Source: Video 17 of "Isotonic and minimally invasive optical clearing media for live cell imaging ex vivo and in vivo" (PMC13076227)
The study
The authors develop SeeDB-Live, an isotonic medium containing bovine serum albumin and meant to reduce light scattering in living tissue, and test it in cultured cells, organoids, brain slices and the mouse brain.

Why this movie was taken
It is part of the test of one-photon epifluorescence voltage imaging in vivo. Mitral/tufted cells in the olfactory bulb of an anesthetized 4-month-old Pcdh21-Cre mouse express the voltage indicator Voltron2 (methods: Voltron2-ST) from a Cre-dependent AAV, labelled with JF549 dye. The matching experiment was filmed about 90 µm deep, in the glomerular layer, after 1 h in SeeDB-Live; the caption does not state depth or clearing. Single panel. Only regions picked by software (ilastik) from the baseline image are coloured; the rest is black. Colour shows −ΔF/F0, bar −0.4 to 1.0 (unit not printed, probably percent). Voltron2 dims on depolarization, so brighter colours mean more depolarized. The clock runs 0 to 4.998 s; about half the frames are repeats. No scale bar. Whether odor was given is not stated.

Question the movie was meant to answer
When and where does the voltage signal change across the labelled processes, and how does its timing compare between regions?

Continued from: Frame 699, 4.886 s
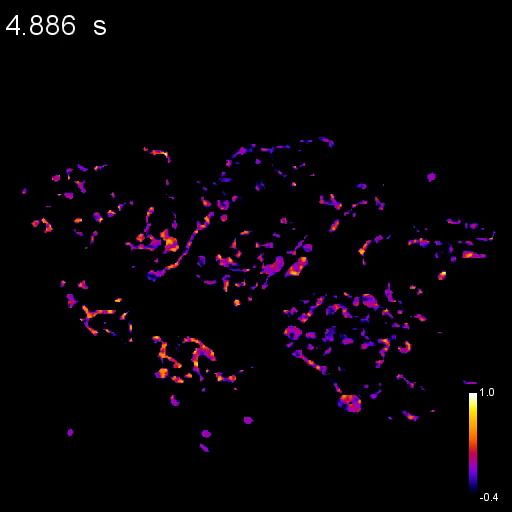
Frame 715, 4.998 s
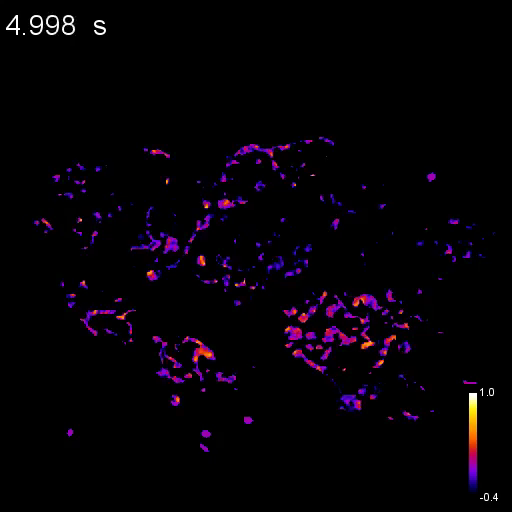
Depolarization passes through the labelled groups in sequence as the movie ends. The lower-left and left-flank forked processes peak together near 4.900 s, and the far-right processes and putative soma are high by 4.928 s. The thick processes' left neighbours follow at 4.942 s, then small processes above them at 4.956 s. This order probably reflects differently timed inputs rather than a travelling wave, since neighbouring groups do not fire in spatial order and earlier sequences differed.

The left neighbours again peak with the long flanking process while the thick pair stays modest, strengthening the two-population reading. The putative soma is raised from 4.914 to 4.942 s and the lower oblique process with it at first; both are below baseline at 4.998 s, which fits their connection.

By 4.984 s the central and right-hand groups fall well below baseline while the lower-right core stays near it. Looking back, the thick processes fired in ten successive cycles at intervals of 0.43-0.53 s, usually 56-112 ms after the core, so a shared rhythm near 2.1 Hz sets much of this timing while each glomerulus-like group answers at its own phase and not in every cycle. Breathing is the likely source but was not recorded, and 14 ms steps cannot separate single spikes from bursts.

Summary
Mitral and tufted cells collect sensory input in glomerular tufts, where shared glutamate, gap junctions and inhibition are known to shape their voltage. Here their processes formed local groups that depolarized together, mostly at different phases of a shared rhythm near 2.1 Hz. The lower-right core, probably one glomerulus, fired almost as a unit near 0.364, 0.854, 1.344, 1.834, 2.436, 2.828, 3.262, 4.172-4.242 and 4.746 s, with weak responses near 2.268 and 3.710 s. The thick central processes fired in ten successive cycles, beginning near 0.434, 0.938, 1.400, 1.904, 2.422, 2.898, 3.374, 3.808, 4.340 and 4.802 s. Onsets and falls often took one or two 14 ms steps, which suggests spikes or bursts riding on slower synaptic drive. The lower-left group keeps the beat less well; it fired as a unit at 1.106, 1.288, 3.934 and 4.046 s. By 4.998 s the core was near baseline and most other groups were below it.

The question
Yes for groups, partly for mechanism. Voltage changes throughout the movie, and its timing is shared within local groups rather than across the field. Core and central group both repeat about every 0.48 s. The central group's first firing came 56-112 ms after the core's last peak in nine of ten cycles (one of these after only a modest core rise), and one step before it at 2.422 s. The far upper-left processes tend to peak about 200 ms after the core. The far-right group also follows the beat, more weakly. Different phases argue against uniform motion or blood-flow change, but breathing-linked movement, scattered light and background correction could affect small differences. Breathing and odor were not shown, glomerular borders are inferred, and 14 ms steps cannot resolve single spikes or fast spread along dendrites.

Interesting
First, the 0.48 s cycle lies in the breathing range of anesthetized rodents (2-4 Hz; PMC7378796), where tufted and mitral cells lock to sniffs at different phases even without odor. Breathing-driven sensory input with a different latency per glomerulus is the likeliest cause. Confidence is high in the rhythm and moderate in its source. Recording nasal airflow, then blocking the nostril, would test it.

Second, one glomerulus-like cluster seems to hold several cells. The core's left-edge profile and upper oblique process fire nearly alone at 2.268 and 3.920 s, and the thick central processes and their left neighbours fire separately at 3.808-3.906, 4.326-4.368 and 4.802 s but together at 3.374 s. Separate cells are likely, though adjoining glomeruli remain possible. Tracing single cells would test this.

Third, the putative soma follows the lower oblique process and closest short process, not the core's tufts: it fires at 2.562 s while they are quiet and is low when they fire. It probably belongs to another cell. Confidence is moderate, because blur from the soma may tie it to its neighbours. Dye-filling it would help.

